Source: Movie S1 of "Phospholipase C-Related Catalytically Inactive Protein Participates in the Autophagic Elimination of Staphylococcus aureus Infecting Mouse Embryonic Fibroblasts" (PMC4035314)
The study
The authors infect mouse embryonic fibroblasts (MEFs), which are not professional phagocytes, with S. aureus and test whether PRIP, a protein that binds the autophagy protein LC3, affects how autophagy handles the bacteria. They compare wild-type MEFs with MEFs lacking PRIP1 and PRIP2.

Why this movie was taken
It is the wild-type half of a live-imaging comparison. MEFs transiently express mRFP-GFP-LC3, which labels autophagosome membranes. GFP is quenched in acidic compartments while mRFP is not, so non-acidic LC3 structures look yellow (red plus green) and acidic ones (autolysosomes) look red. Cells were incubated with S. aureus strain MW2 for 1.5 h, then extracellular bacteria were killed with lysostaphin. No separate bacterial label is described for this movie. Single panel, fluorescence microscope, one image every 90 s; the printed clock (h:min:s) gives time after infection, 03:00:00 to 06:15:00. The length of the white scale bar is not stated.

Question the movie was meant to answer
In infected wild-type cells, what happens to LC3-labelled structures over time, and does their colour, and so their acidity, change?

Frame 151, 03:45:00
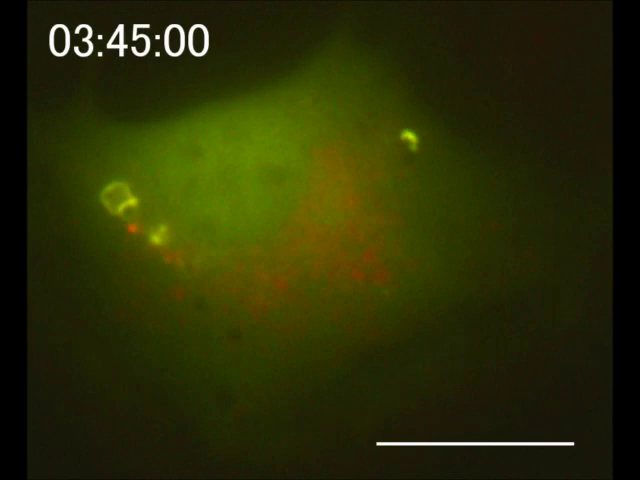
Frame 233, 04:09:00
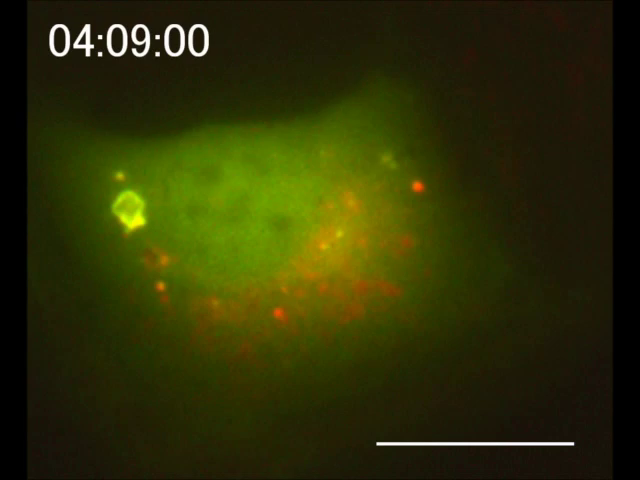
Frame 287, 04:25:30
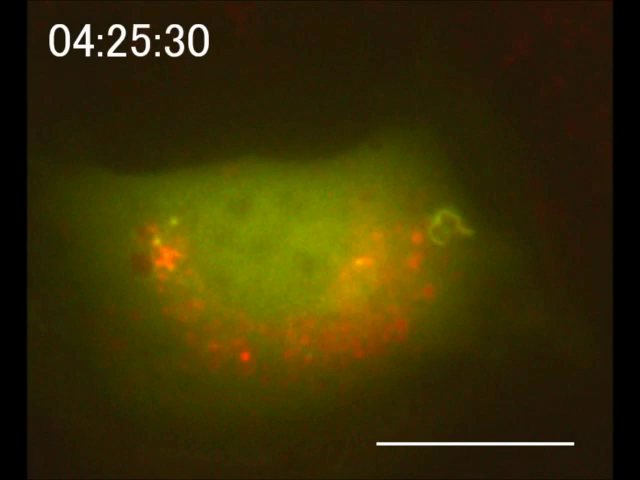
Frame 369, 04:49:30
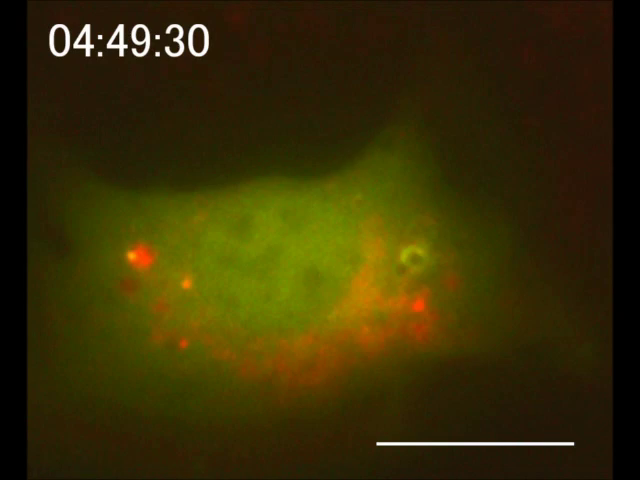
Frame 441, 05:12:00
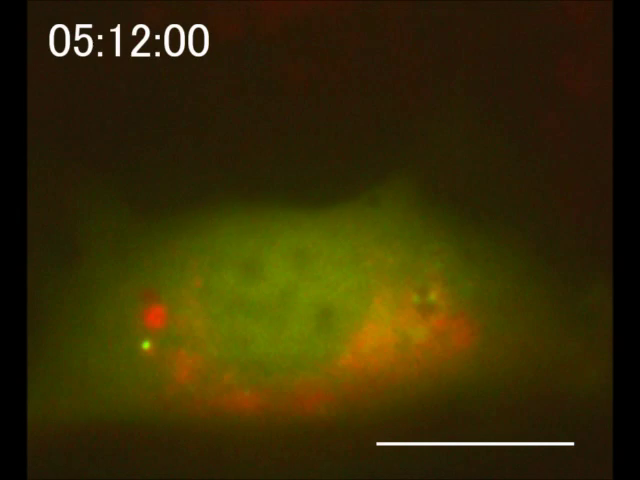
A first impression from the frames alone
Dark vacuoles seem to gain LC3 in place, yet later behave as if LC3 were inside an acidic space. Seen: pre-existing dark, LC3-poor vacuoles gain a rim (partial, then complete at 05:24-05:27), and these or the same-site rings later lose GFP and keep mRFP (04:18-04:24; 05:43:30-05:45). Known: LC3 joined to the outer face of a single membrane faces neutral cytosol and should not be acid-quenched, whereas LC3 enclosed by an engulfing autophagosome should. Inference: the cell may mark the vacuole first and engulf it afterwards, or the coat may have been a wrapping phagophore from the start. The beads that settle on the first ring and thicken it by 03:57 would fit a second, engulfing step.

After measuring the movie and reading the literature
Dark vacuole gains LC3 coat, later acidifies
In one infected mouse cell, one dark body clearly gained a coat of the autophagy protein LC3 and two coated bodies later lost mainly the acid-sensitive colour, which fits ordinary wrapping and acidification; whether the cell marks the vacuole first and wraps it afterwards is untested.

What cannot be tested here comes first. The proposal that a vacuole is marked with LC3 and engulfed afterwards needs a membrane count, a damage marker, labelled bacteria, and cells lacking either canonical autophagy (FIP200) or single-membrane LC3 conjugation (ATG16L1 WD domain). None is available in this widefield movie, so the interpretation is undecided.

What is seen, in one cell: one of the two proposed vacuoles (A) is a clear dark body that gains a coat. Its green ring score is at baseline through 03:27, 8.2 at 03:28:30 and 30.3 at 03:36, with red rising in step. Its green excess then falls from 102 to 8 between 04:18 and 04:25:30 while red goes from 98 to 81, mostly before a movie-wide colour shift. It collapses meanwhile.

Vacuole B is ambiguous as a first coating. A dark lobe gains a crescent and then a rim between 05:22:30 and 05:30, but lobes in its cluster had rims earlier and a blurred image breaks its history. Its colour change is better: G/R goes from 1.33 to 0.41 in 90 s, below its noisy earlier range of 0.86-2.06, with a lobed orange outline kept. A neighbour also falls, 1.52 to 0.96, and some green remains. So 2 of 4 rings followed lose mainly green; a third is probable but its red also drops, and the fourth stays yellow.

Inference: the simplest account is xenophagy, in which the vacuole or its remnants are the cargo, are wrapped, and reach lysosomes. EM in Salmonella-infected mouse fibroblasts shows such phagophores following bacterial outlines. B's crescent and persistent outline favour it; A's even start and collapse do not. Beads thickening A fit either one growing coat or a second membrane. Gain of LC3 around an existing vacuole therefore does not demand a marking step.

The source paper already shows vacuole A in Fig 4A and plots its yellow period in Fig 4B, and reports yellow-to-red conversion. It does not describe the dark precursor or a two-step order. The DKO movie shows no clear repeat. The two-step idea is published for pneumococci in MEFs. What remains is a dark precursor in one vacuole and a roughly 90 s colour change in another: modest, and largely expected.

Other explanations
1. LC3 on the vacuole's single membrane first, engulfment second (about 0.15). For: known for pneumococci in MEFs; A's even start and later bead-linked thickening, 1 of 2 vacuoles. Against: no drop in LC3 between steps and no second rim seen; one growing coat explains the same images. Untested.
2. Single-membrane coat only; outer LC3 is lost while red signal comes from lysosomes gathering on the vacuole (about 0.12). For: red bodies touch A and B before the change; A collapses; B's red rises 20.7 to 28.1, which added red material could explain. Against: B's red lies on the same lobed outline.
3. Focus, display, bleaching or mistaken identity (about 0.08). For: movie-wide colour shift at 04:25:30; D's ratio also falls at 05:45; B's own ratio is noisy (0.86-2.06); blurred images; identity break at 05:12. Against: A's decline mostly precedes the shift; B falls 3.2-fold against 1.6-fold in D.

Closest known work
Nearest opened: PMC6957511 (passages), S. pneumoniae in MEFs: single-membrane, FIP200-independent LC3 vacuoles precede and are needed for canonical double-membrane ones. Same cell type and same two-step idea; differs in bacterium, time (1-2 h) and decisive genetics plus EM. Left as new: only the untested possibility that S. aureus does likewise.
PMC8629118 (opened, passages): Salmonella in mouse fibroblasts; phagophores follow bacterial outlines, vacuole remnants inside. Matches the favoured reading; other bacterium, EM.
PMC11731705 (opened, passages): LC3 arriving on M. tuberculosis vacuoles in time-lapse; those vacuoles did not acidify.
PMC3399381 (opened, passages): S. aureus in WIPI-1-positive vesicles; no matching time-lapse in the passages read.
Abstracts only, not opened: PMC8013776, PMC5632962, PMC9604538, PMC10561555.

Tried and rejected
Display or focus change as the whole cause: unlikely for A by timing and for B by comparison with D, though part of B's change is shared. The Laplacian sharpness measure did not register even the visibly blurred 05:25:30 image, so it failed its positive control and is not used. Automatic ring scores for B up to 05:24 are not used as evidence of coating because they fit the touching ring. B as a clean first coating: rejected. The ring score at 03:27 as the start of A's coat: not above baseline, so the measured start is 03:28:30.

